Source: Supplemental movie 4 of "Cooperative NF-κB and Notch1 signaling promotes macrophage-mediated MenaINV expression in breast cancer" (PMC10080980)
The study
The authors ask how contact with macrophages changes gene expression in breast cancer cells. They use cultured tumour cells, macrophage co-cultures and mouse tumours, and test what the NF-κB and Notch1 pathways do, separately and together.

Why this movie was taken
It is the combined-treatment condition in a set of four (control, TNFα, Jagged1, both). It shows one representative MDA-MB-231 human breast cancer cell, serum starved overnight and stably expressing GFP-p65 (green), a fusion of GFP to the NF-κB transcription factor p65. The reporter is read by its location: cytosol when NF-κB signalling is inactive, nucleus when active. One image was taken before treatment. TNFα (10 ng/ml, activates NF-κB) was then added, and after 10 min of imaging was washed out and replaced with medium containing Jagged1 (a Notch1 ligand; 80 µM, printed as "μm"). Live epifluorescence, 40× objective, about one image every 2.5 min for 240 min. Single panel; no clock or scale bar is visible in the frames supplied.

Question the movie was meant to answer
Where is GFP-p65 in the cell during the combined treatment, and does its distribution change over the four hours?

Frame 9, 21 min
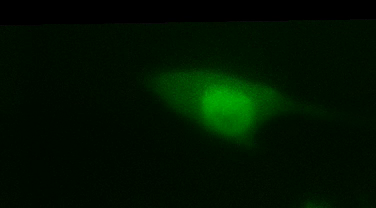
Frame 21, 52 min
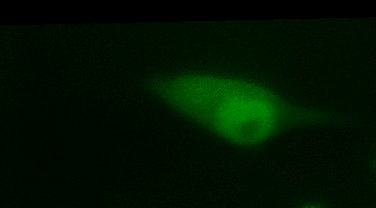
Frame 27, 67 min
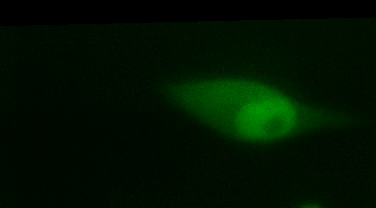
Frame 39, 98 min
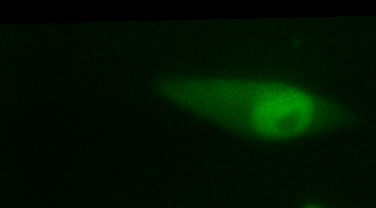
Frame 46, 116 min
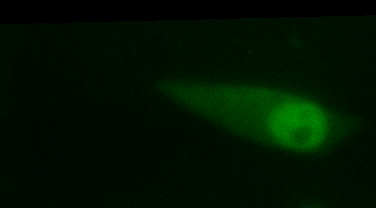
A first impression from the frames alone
P65 partly leaves the nucleus, then holds at an intermediate nuclear level for over three hours after a 10-min TNFα pulse. Seen: nuclear GFP-p65 drops and cytoplasm brightens from about 21 to 44 min. Contrast then recovers between about 57 and 100 min, and the nucleus stays roughly twice its surroundings to 240 min, never returning to the dark baseline. Established: a short TNFα pulse commonly gives one peak cleared by resynthesised IκBα, although some cell types hold p65 nuclear after TNFα alone. Inference: import and export reach a new balance, so the feedback starts but does not finish. Earlier notes record clearance in the TNFα-only companion cell, so Jagged1-Notch1 input after the wash is a candidate. Incomplete TNFα washout, lingering IKK activity, or excess GFP-p65 outrunning IκBα are rivals.

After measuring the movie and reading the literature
NF-κB partly leaves nucleus, then stays high
After a 10-minute TNFα pulse followed by Jagged1, this breast cancer cell kept NF-κB mostly in its nucleus for four hours, as the paper itself reports; in the one matching mouse-cell movie NF-κB left until nucleus and cytoplasm were equally bright and then went back in.

NF-κB normally limits itself: it induces IκBα, which carries p65 out of the nucleus again. What cannot be settled here comes first. These movies hold one film per condition and no inhibitor added after the wash, so the cause is untested.

The assigned observation mostly holds. In the single main cell GFP-p65 enters by 15 min (nuclear/cytoplasm ratio 0.4 to 2.7), falls to about 2.0 near 40-45 min, and stays between about 2.3 and 2.8 from 60 min on. Frame noise is about 0.07. It never nears baseline.

The reported contrast recovery at 57-100 min is weaker. Nuclear brightness does not rise; the cytoplasm beside the nucleus dims as the cell respreads, and nuclear amount rises only about 13% before falling back. Re-entry in this cell is not shown.

Among companions, 2 of 2 TNFα-only cells clear and the control stays cytosolic. The only other combined-treatment cell, from mouse 6DT1, loses nuclear contrast at 80 min (ratio 1.02) and regains it by 143 min (3.06). Its nucleus dims from 101 to 69, then brightens to 114, opposite to its cytoplasm. So clear exit and return is 1 of 2 combined cells. Measurements against it: the ratio tracks cell area (-0.84), and whole-cell signal changes as more of the cell enters the cropped frame. Before 62 min the ratio falls without nuclear dimming. Cropping cannot make the nucleus dim and recover while cytoplasm does the reverse, and edges stay sharp.

One of two tracked Jagged1-only cells begins entry after about 190 min. But the TNFα-only 6DT1 cell also rises slightly late (0.29 to 0.54), which speaks against a Jagged1-only cause. I infer, at about 45%, that feedback begins and later import opposes it; export blocked throughout does not fit the 6DT1 cell.

The paper already has the main result: it states four-hour retention, and Fig. 2B plots a combined-treatment mean falling from about 69,000 to 57,000 and holding. Blots of wild-type cells agree. It measured only a nuclear circle, and the 6DT1 stills skip the trough. PMC2848210, the nearest outside paper opened, already shows variable second peaks hidden by averaging, under bacteria.

The finding is real but in the source paper. What is left is one cell's exit and return. The existing 45-cell recordings could count how many cells do this per condition; an IKK inhibitor added at 80 min would stop re-entry if import needs IKK, and leave it if not.

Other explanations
1. Nuclear retention by Notch1 intracellular domain with export blocked (authors' model): about 20%. For: flat Fig. 2B mean, nuclear blots. Against: 1 of 2 combined cells (movie 8) loses and regains nuclear p65, so export was not blocked throughout in that cell; retention beginning after the second entry remains possible.
2. Residual TNFα, lingering IKK activity or autocrine cytokine: about 17%. Against: the nominally same wash in plain medium lets 2 of 2 TNFα-only cells clear. For: washing varies by dish, and the late rise in movie 6 shows a second rise without Jagged1.
3. Ligand-preparation effect unrelated to Notch: about 10%. No control peptide is shown; it predicts the same late entry.
4. GFP-p65 outrunning IκBα: about 8%. The text says GFP-p65 is near endogenous level, but in Fig. S3G the 6DT1 GFP-p65 band looks much heavier than the endogenous one, so this is less excluded in 6DT1. Against: the same lines clear after TNFα alone, and wild-type 231 cells keep nuclear p65 at 4 h.
5. Shape change as the source of the main movie's 57-100 min contrast recovery: about 65% for that sub-claim; it cannot explain N/C above 2 for hours.
6. Shape, cropping or focus as the whole of movie 8's dip: about 15%, a separate sub-claim. Against: nuclear level and cytoplasm move oppositely (correlation -0.61), and cell-edge sharpness is not lower at the dip (0.162 against 0.10-0.14 elsewhere). An in-cell texture score correlates 0.93 with N/C but includes nuclear contrast itself, so it is not an independent focus test.

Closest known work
PMC10080980 (source, opened): states and plots the sustained plateau; no single-cell exit or re-entry.
PMC2848210 (opened in passages) is the nearest outside paper: live GFP-p65, second peaks variable between cells at 40-140 min intervals, masked in population means by asynchronous activation; it says a short TNFα pulse gives one peak. Same kind of movement and masking; differs in stimulus (bacteria) and has no Notch ligand.
PMC3050740 (opened in passages): 5-min TNFα pulses; cells respond as if perturbed from a stable resting state, no intrinsic oscillation. Fits the TNFα-only movies.
PMC11524587 (opened in passages): sustained, non-oscillatory RELA in pancreatic cancer cells, cell-line dependent; TNFα response studied for hours with no Notch ligand.
PMC5177917 (opened in passages): brief TNF pulse does not sustain NF-κB in the authors' model.
PMC6587483 (listing only): Notch1 intracellular domain with p65.
Left as new, at most: exit and re-entry after TNFα pulse then Jagged1, in 1 of 2 cells.

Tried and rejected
Hand-interpolated ring measures gave false dips near 120-140 min in the main movie and a false zero in movie 8 frame 4; replaced by segmentation or excluded. An apparent 130-min pulse in the second cell of movie 3 was a tracking error: the nucleus stays dark. Movie 8 segmentation fails near 75-87 min when contrast vanishes; its trough rests on hand-keyed discs, repeated with interior cytoplasm, and on the images. The automatic peak-trough statistic did not find the main movie's early peak in its restricted window and is not used for it. My earlier statement that no 6DT1 time course is plotted was too broad: Fig. S3B plots TNFα doses. A paper recalled for Notch1 nuclear retention was not in the collection and is not used.

